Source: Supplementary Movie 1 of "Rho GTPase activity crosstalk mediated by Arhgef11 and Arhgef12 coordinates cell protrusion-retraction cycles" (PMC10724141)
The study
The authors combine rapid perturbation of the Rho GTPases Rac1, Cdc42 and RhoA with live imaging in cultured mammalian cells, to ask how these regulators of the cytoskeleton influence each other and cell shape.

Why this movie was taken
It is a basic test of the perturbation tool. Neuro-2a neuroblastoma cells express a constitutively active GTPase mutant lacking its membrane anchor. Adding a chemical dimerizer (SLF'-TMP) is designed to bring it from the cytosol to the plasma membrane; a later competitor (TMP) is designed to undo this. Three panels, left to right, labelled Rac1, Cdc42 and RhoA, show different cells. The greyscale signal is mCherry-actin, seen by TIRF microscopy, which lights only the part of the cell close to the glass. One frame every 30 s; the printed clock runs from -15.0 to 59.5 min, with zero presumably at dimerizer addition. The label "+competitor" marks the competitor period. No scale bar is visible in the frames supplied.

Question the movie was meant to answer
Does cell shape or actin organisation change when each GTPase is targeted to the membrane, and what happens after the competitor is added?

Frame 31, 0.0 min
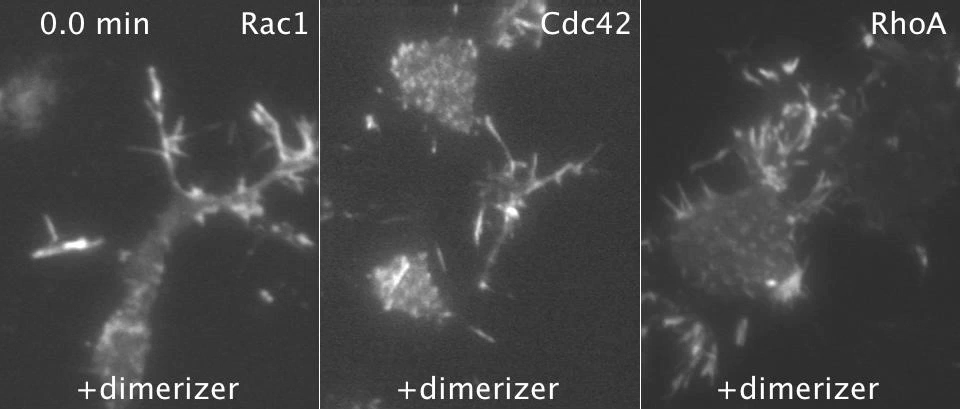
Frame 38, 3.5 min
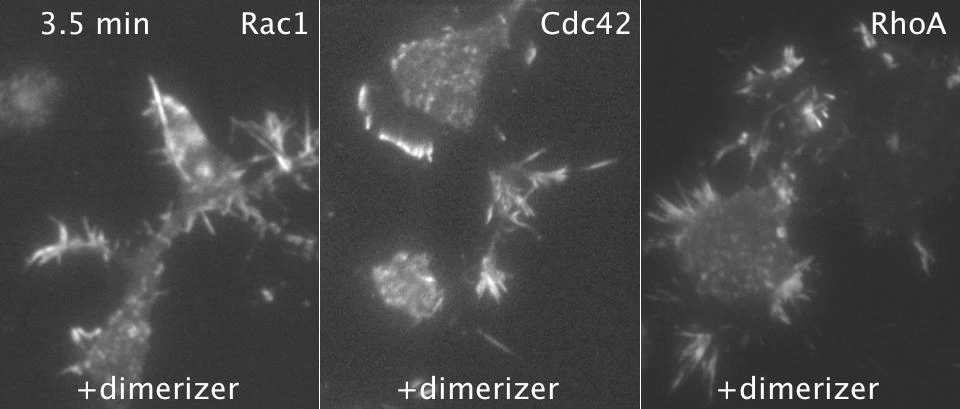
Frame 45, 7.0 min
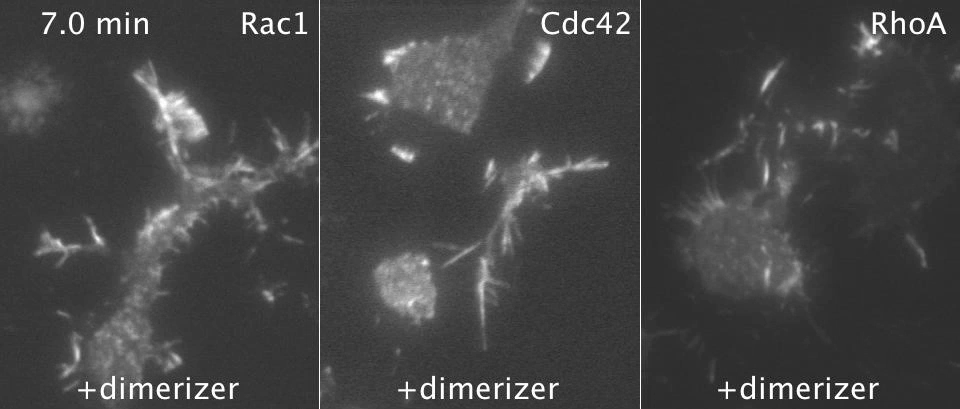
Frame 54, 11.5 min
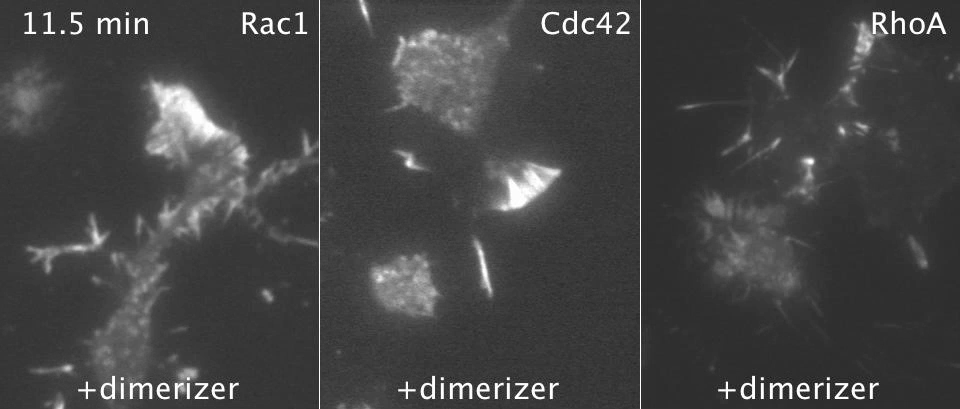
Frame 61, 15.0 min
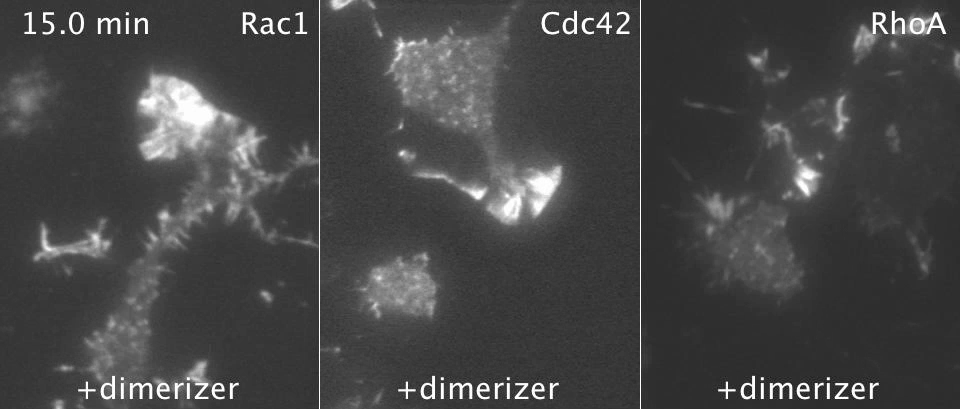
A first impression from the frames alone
Locked-active Rac1 yields a large sheet at only one of several available ends. Seen: after dimerizer, one upper branch that had already carried a spiky fan before 0.0 min becomes a broad ribbed sheet. A smaller sheet appears beside it at the hub. The side branch and the branch on the far side of the hub stay bundled and spiky throughout, and the body makes no sheet. Inference: if recruitment is roughly uniform (not shown here), active Rac1 is permissive rather than instructive. A local factor such as WAVE, lipid composition, adhesion, or competition for a limited actin/Arp2/3 pool would then choose the site. This is a possible winner-take-all effect seeded by earlier protrusion history.

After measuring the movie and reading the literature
Active Rac1 spreads one branch, not another
In one branched nerve-like tumour cell (1 of 1 seen with actin), sending locked-active Rac1 to the membrane was followed by an actin sheet on one branch and the adjoining fork, while a thin side branch that also carried Rac1 stayed spiky; why that place was chosen was not tested.

What could not be tested comes first. There is one Rac1 cell with actin, no marker for WAVE, adhesion or lipids, and no time course of Rac1 at the separate ends. The cause of site choice therefore stays open.

What is seen, in 1 of 1 cell: within about two minutes of dimerizer a veil fills one flank of the upper branch. It grows from about 20 to 103 square micrometres, widens threefold and dissolves after competitor. The adjoining hub also spreads and merges with it. The left side branch gains a little actin but stays narrow and spiky. The unequal response is real.

Parts of the report do not hold. The right-hand branch carried the larger fan at time zero and then lost it, and its tip lies at the crop edge. The body showed brief ruffle-like edges and a bright patch nearby. And the cell had a broad lamella fifteen minutes before dimerizer: total wide area in the upper field was 141 square micrometres then, 84 just before dimerizer and 171 during it. The dimerizer-period sheet is brighter and elsewhere, but not much larger than that spontaneous one.

Is the site set by history? The early lamella covers 72% of the later hub sheet but only 4% of the main sheet. The main sheet is mostly on new ground, so a memory of earlier spreading is not supported. Nor did the largest fan win.

Is it winner-take-all? Upper and right branches trend in opposite directions (-0.72), but detrended the link is absent (+0.10), and hub and side branch rise with the winner. Little support.

Where was Rac1? Supplementary Fig. 1a shows the tagged mutant in this cell, in the side branch as well as the sheet, and the body box shows recruitment at once. So missing construct is very unlikely. But Rac1 is brightest in the sheet at 24 minutes, which may reflect flat membrane on the glass or a true higher dose.

Movie 2, a different cell without actin, shows Rac1 rising in all six regions sampled, with several ruffle-like patches and a thin tail that stays thin. One sheet per cell repeats in 0 of 1.

I give about 45% to a local condition downstream of Rac1, 25% to dose and 20% to geometry. Fig. 1b marks the responding end with an arrow; Figs 2 and 3 plot GTPase signals, not sheet site. Closest opened work, PMC4029798, finds that Rac1 Q61L gives all-round lamellipodia in PC-3 cells and that starting a sheet with photoactivated Rac1 needs PI3K. What remains new is a description of one cell.

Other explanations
(1) Higher active-Rac1 dose at the sheet end: about 25%. For: construct visibly brightest in the sheet at 24 min, the first reader's own refutation sign. Against: a flat sheet on the glass fills the TIRF field better than a thin branch; one late image cannot order cause and effect. Deciding test (Rac1/membrane-marker ratio before onset) cannot be run on the files supplied.
(2) Geometry and sampling: thin side branch lacks membrane or grip, sheets may lift out of TIRF or lie outside the crop: about 20%. For: frame cuts body and right branch; brief body ruffles.
(3) Winner-take-all for actin or Arp2/3: about 4%. For: right fan falls as upper sheet grows, raw -0.72. Against: detrended +0.10, hub and side rise with the winner, field actin total rises, right branch collapsed and recovered before dimerizer.
(4) Spontaneous spreading coinciding with dimerizer: about 5%. For: early lamella of 141 um2 wide area with no dimerizer. Against: onset within 2 min and dissolution after competitor; 86+/-11% of 46 cells protrude and 94+/-6% of 40 reverse.
(5) Other ends belong to cells without construct: about 1%.

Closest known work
Nearest opened: PMC4029798 (passages): PC-3 cells with Rac1 Q61L have lamellipodia around the entire circumference; starting, far more than keeping, a PA-Rac1 lamellipodium needs PI3K. Same: locked-active Rac1 plus need for a second signal to start a sheet. Differs: chronic expression, unbranched cells, all-round response.
PMC3737352 (opened, passages): local PA-Rac1 enlarges neuronal growth cones and needs PI3K. Differs: local light.
PMC4805541 (opened, passages): local PA-Rac1 at neurite bases gave full or partial actin waves in 10 of 18 activations. Differs: hippocampal, local.
PMC4179493 (opened, passages): Coro1C/RCC2 focus Rac1 activation to one protrusion; Q61L should bypass this (inference).
PMC6413885 (opened, passages): recruited RacGEF gave actin along the whole perimeter in Dictyostelium; opposite result.
PMC10393062 (opened, passages): global Opto-RhoGEF activation changes endothelial cell shape; passages read give no site choice.
PMC10553818: search result only, not opened. PMC10724141: source, opened.
Left as new: only the description of unequal ends in one Neuro-2a cell carrying recruited Rac1 throughout.

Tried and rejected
Site set by earlier lamella: tested by footprint overlap; fails for main sheet (4%), holds for hub (72%). Site set by largest fan at 0 min: right fan was larger. Winner-take-all: no detrended anticorrelation under dimerizer; weak test, one cell. Missing construct: Supplementary Fig. 1a argues against. Saturation, splice, drift: rejected. Movie 2 regional gains (1.6-3.7-fold): colour-map inversion fitted poorly (mean error about 23), so only the rise in all regions is used. Positive control: the opening detector picks up the visible frame-1 lamella.

